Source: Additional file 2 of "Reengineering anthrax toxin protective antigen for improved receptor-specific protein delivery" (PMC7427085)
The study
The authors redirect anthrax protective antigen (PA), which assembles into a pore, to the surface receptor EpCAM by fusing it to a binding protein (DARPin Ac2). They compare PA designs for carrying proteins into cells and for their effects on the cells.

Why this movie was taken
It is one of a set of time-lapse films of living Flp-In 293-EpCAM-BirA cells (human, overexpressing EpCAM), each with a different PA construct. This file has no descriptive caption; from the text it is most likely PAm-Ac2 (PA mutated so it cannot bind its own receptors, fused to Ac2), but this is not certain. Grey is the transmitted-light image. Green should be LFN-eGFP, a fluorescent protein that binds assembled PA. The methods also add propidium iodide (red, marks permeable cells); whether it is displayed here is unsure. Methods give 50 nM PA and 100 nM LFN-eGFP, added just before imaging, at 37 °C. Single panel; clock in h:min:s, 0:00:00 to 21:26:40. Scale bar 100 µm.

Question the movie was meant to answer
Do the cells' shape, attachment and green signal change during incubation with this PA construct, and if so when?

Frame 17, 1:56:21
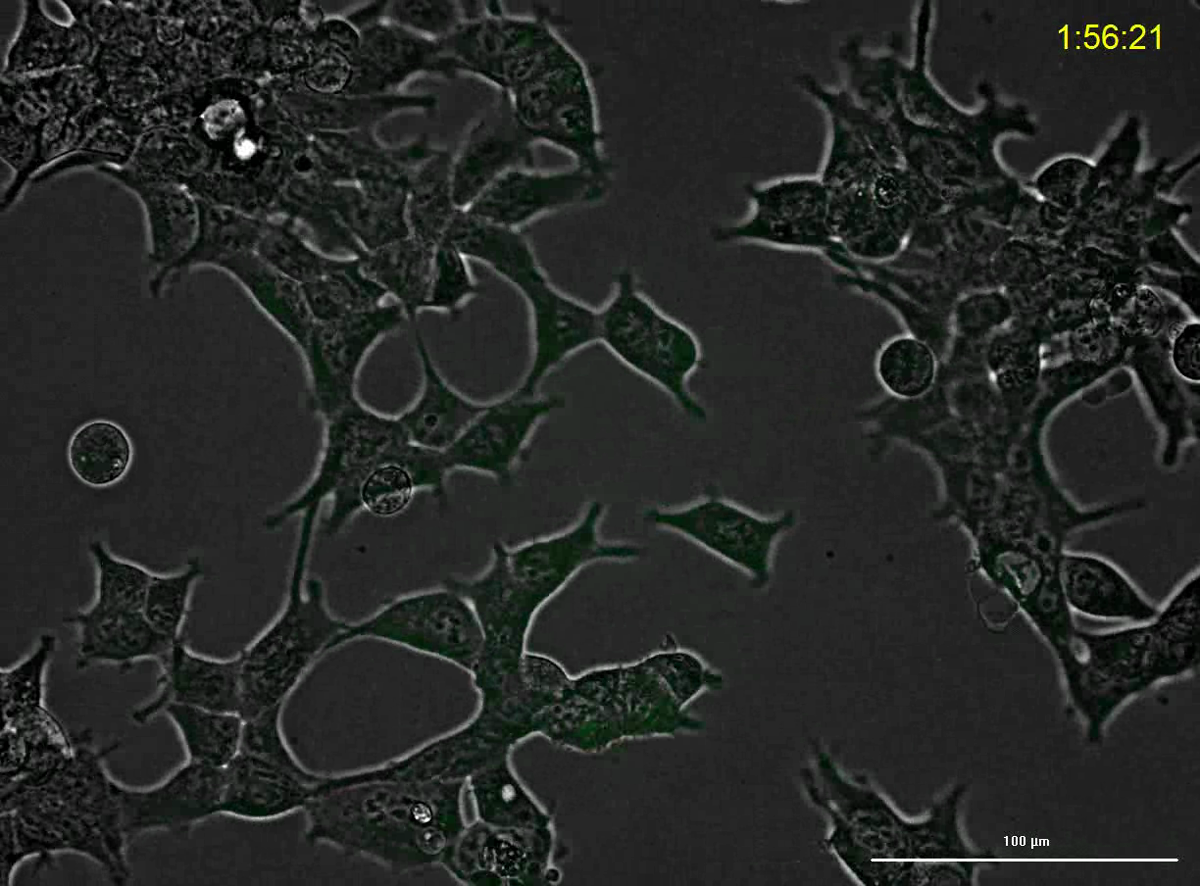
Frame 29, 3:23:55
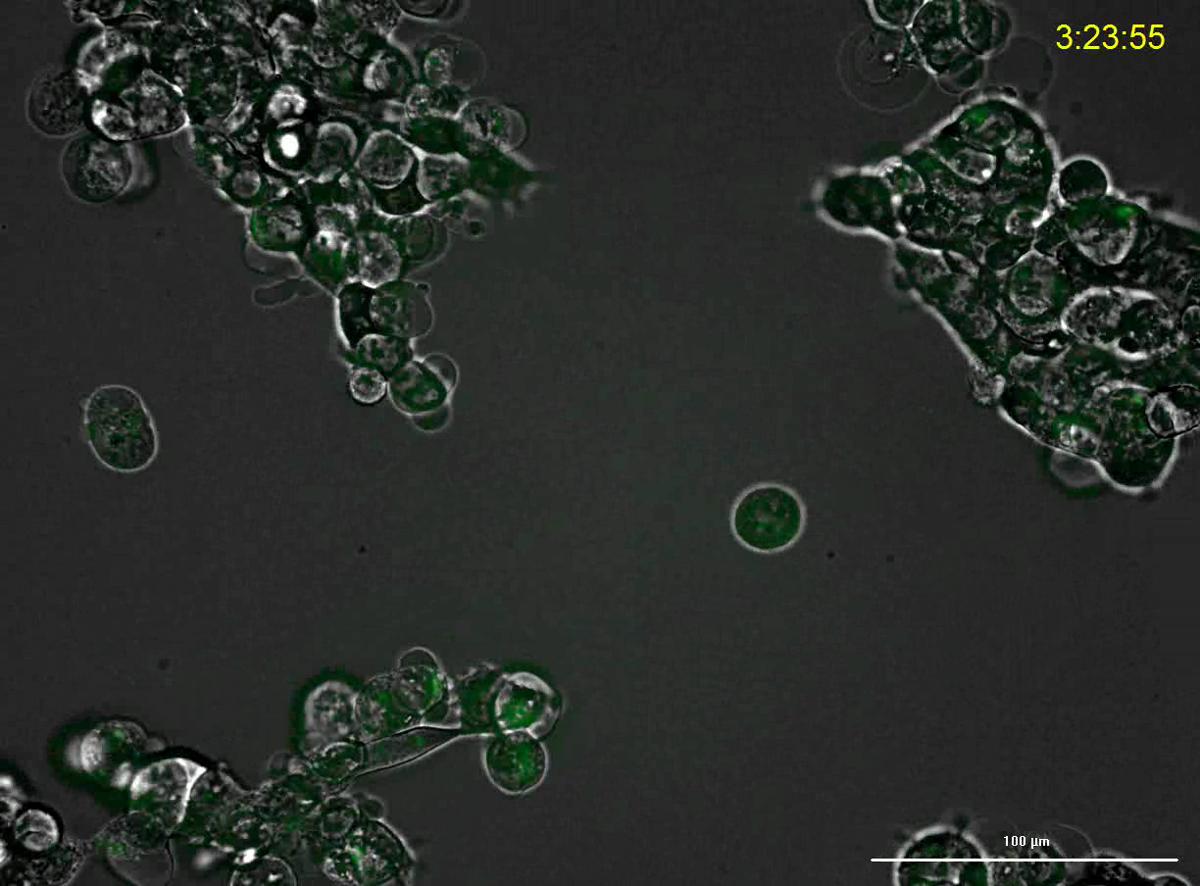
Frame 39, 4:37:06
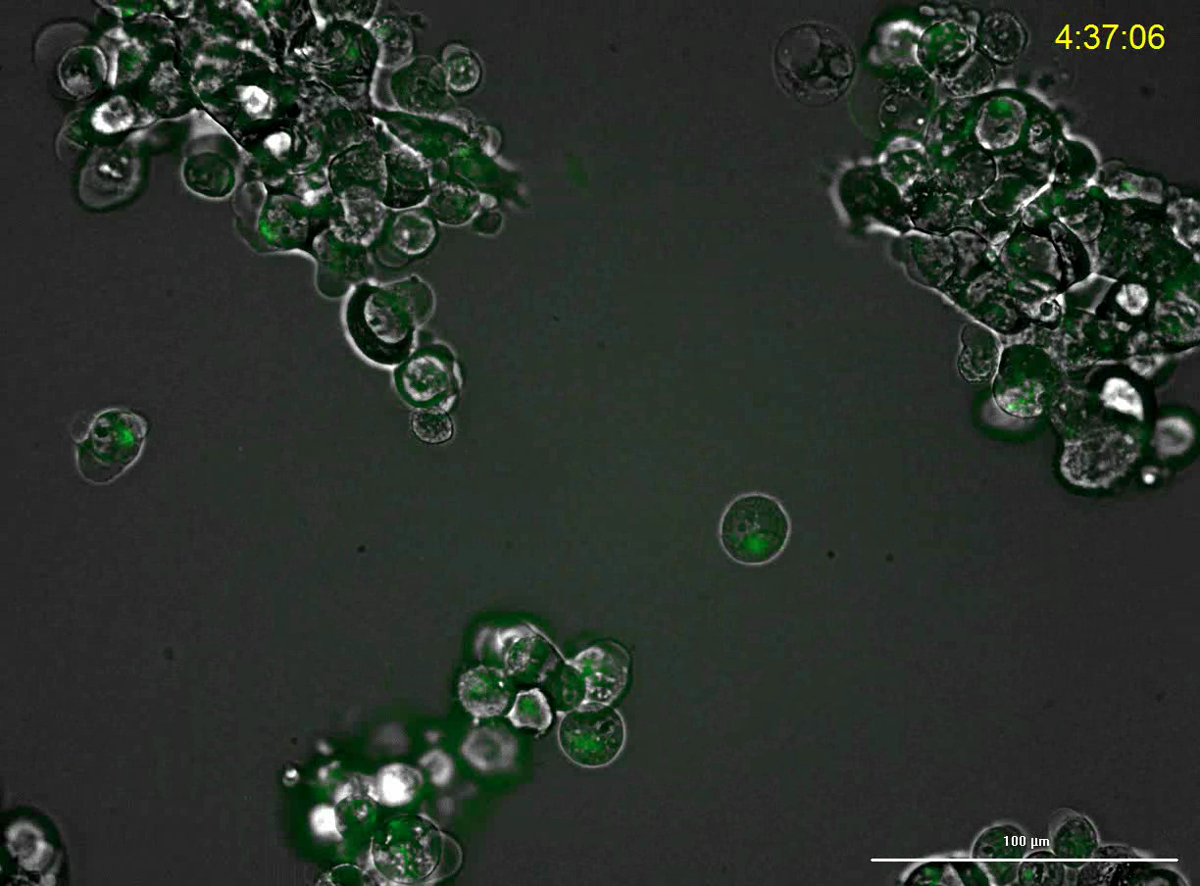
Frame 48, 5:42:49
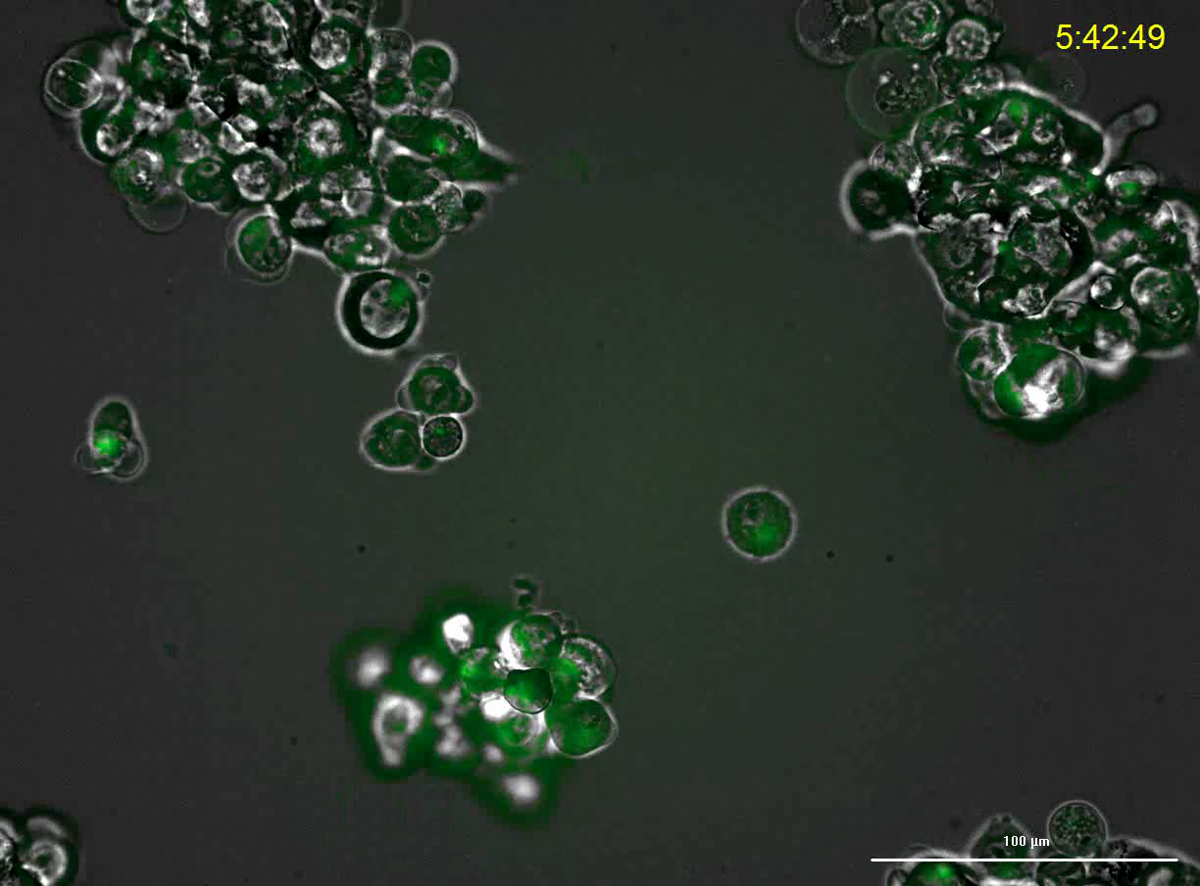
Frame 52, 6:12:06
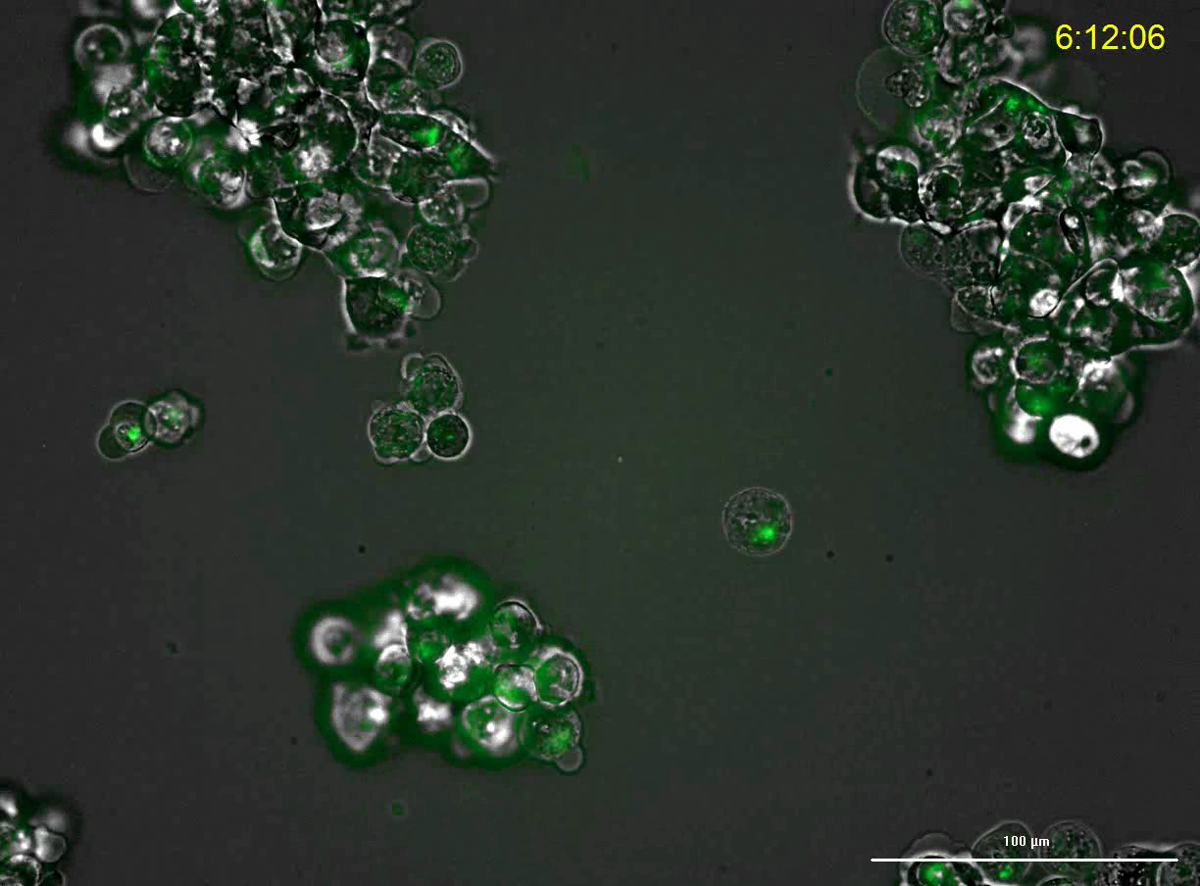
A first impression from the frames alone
Cells lose substrate adhesion within about two hours but hold on to each other for the rest of the film. Seen: flat cells pull off the dish from about 1:56 and are mostly rounded by 4:30. The clumps, the triplet and the floating pair still move as joined units, and a cell chain still holds at 21:26, after several members look lysed. Known: general energy loss or calcium chelation would normally be expected to weaken cadherin contacts too, and EpCAM takes part in cell-cell contact. Inference: either integrin anchorage is selectively switched off by contractility or ion signals, or the oligomeric Ac2-PA on EpCAM cross-links neighbours and glues them. Contacts that outlive cell death would favour glue or passive stickiness over living junctions.

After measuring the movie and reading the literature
Toxin-pore cells round up but mostly stay clumped
In one film, cells given a pore-forming protein pulled in and rounded between about 1.5 and 3.5 hours and mostly stayed in clumps, but three contacts between groups broke, and the chain seen at the end formed only at about 17 hours.

No film here tests contact strength or mechanism: no flow, no junction marker, no excess free Ac2. The one test available, whether contacts between groups last, went against the claim.

The film shows human 293 cells overexpressing EpCAM, treated with PAm-Ac2, a pore-forming protein directed to EpCAM; stills in Fig S2 settle the identity. Flat, spiky cells pull in, bleb and round. Their footprint falls from 0.69 of the field at about 1:20 to 0.35 at 3:24, half-way near 2:11. Dust on the dish does not move, so this is not drift. That part of the observation is right.

That cells hold on to each other for the rest of the film is only a tendency. Most remain in clumps. Yet three contacts between groups break: the bridge between upper and lower islands snaps at frame 20-21, the lower clump leaves cells at bottom left, and a triplet comes off the upper island near 4:50, where a thin tether cannot be excluded. Two contacts form later and last: clump with triplet near 7 h, and upper island with that group near 17:15. The upper island is apart in 83 of 83 frames from 59 to 141, then joined in 34 of 34, or 33 at a stricter threshold. The chain at 21:26 is therefore a late contact. The 'floating pair' was one cell that probably divided.

A sister film with a slower construct repeats the retraction about seven hours later, and contacts break there too. The non-toxic film shows no mass rounding by eye. The 10x PAm-Ac2 film did not show a falling footprint, which counts against using that measure there.

The simplest account is that pores make cells retract, weakly anchored cells come loose, and neighbours remain together in still medium. Selective integrin switch-off, native EpCAM stickiness and glue by Ac2-bearing oligomers are untested; two lasting late contacts fit glue, three breaks do not favour strong glue. Rounding precedes the published PI rise at about 5 h (Fig S3), but that is another recording.

The paper reports that these cells detach and become permeable, and pictures the clumps; it does not discuss contacts in the parts read. Alpha-toxin, another heptameric pore, loosens cells both from the dish and from each other. What is left as new is a small variation on that response, so interest is low.

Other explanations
1. Ac2-PA oligomers cross-link EpCAM on neighbours (glue), about 0.07. For: oligomers carry several Ac2 copies (inference); LFN-eGFP marks cell borders in Figs 2d and 3b, with the stabilised construct; 2 of 2 late contacts last. Against: 3 group contacts break in the main film and at least 2 in file 3. Untested: file 5 cells do not round. 
2. Native EpCAM, a calcium-independent adhesion molecule at very high level, holds cells while anchorage fails, about 0.12. For: retained clumps need no calcium. Against: same breaks; no EpCAM-low cells that round for comparison. 
3. Selective integrin switch-off with living cadherin junctions, about 0.06. For: rounding at 2-3.5 h precedes the published PI rise at about 5 h (Figs 2c, S3), though at another magnification and possibly another dose (Results say 100 nM, Methods 50 nM); pore toxins alter contraction and focal contacts. Against: no molecular data; cell contacts also fail. 
4. Artefact of drift, focus or repeated frames: excluded for the main-film retraction.

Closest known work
Nearest, opened: PMC7427085 (source) reports detachment and pictures the clumps; contacts not discussed. 
PMC6409578 (opened): S. aureus alpha-toxin, also a heptameric pore, loosens cells 'from each other and from the culture dish'. Same: loss of dish hold. Differs: cell contacts are lost more fully, in confluent airway cells. 
PMC4376684 (opened): alpha-toxin changes focal-adhesion and junction phosphoproteins, with partial E-cadherin loss; cites ADAM10 cleavage of cadherin. Differs: molecular study, other toxin and cells. 
PMC6669444 (opened): perfringolysin O contracts cells and remodels actomyosin without detachment. 
PMC7291203 and PMC13154952: search abstracts only (epsilon toxin lowers junction proteins; EpCAM as calcium-independent adhesion molecule). 
Left as new: only the detail that dying EpCAM-rich cells stay largely clumped, with 3 breaks and 2 late contacts. Searches found no paper on this.

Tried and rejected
Footprint in frames 1-5 (background inflates it). Template tracking of triplet and lone cell (minimum r 0.18 and 0.14). Automatic triplet gaps where it merged with the upper mask; a false zero gap at frame 58. Clump-integrity count: threshold-dependent, 75 or 50 of 80. 10x footprint and component size as a test of rounding or glue: no fall in file 4, noisy masks in file 5. Late chain as a survivor: rejected. Drift and repeated frames: excluded.

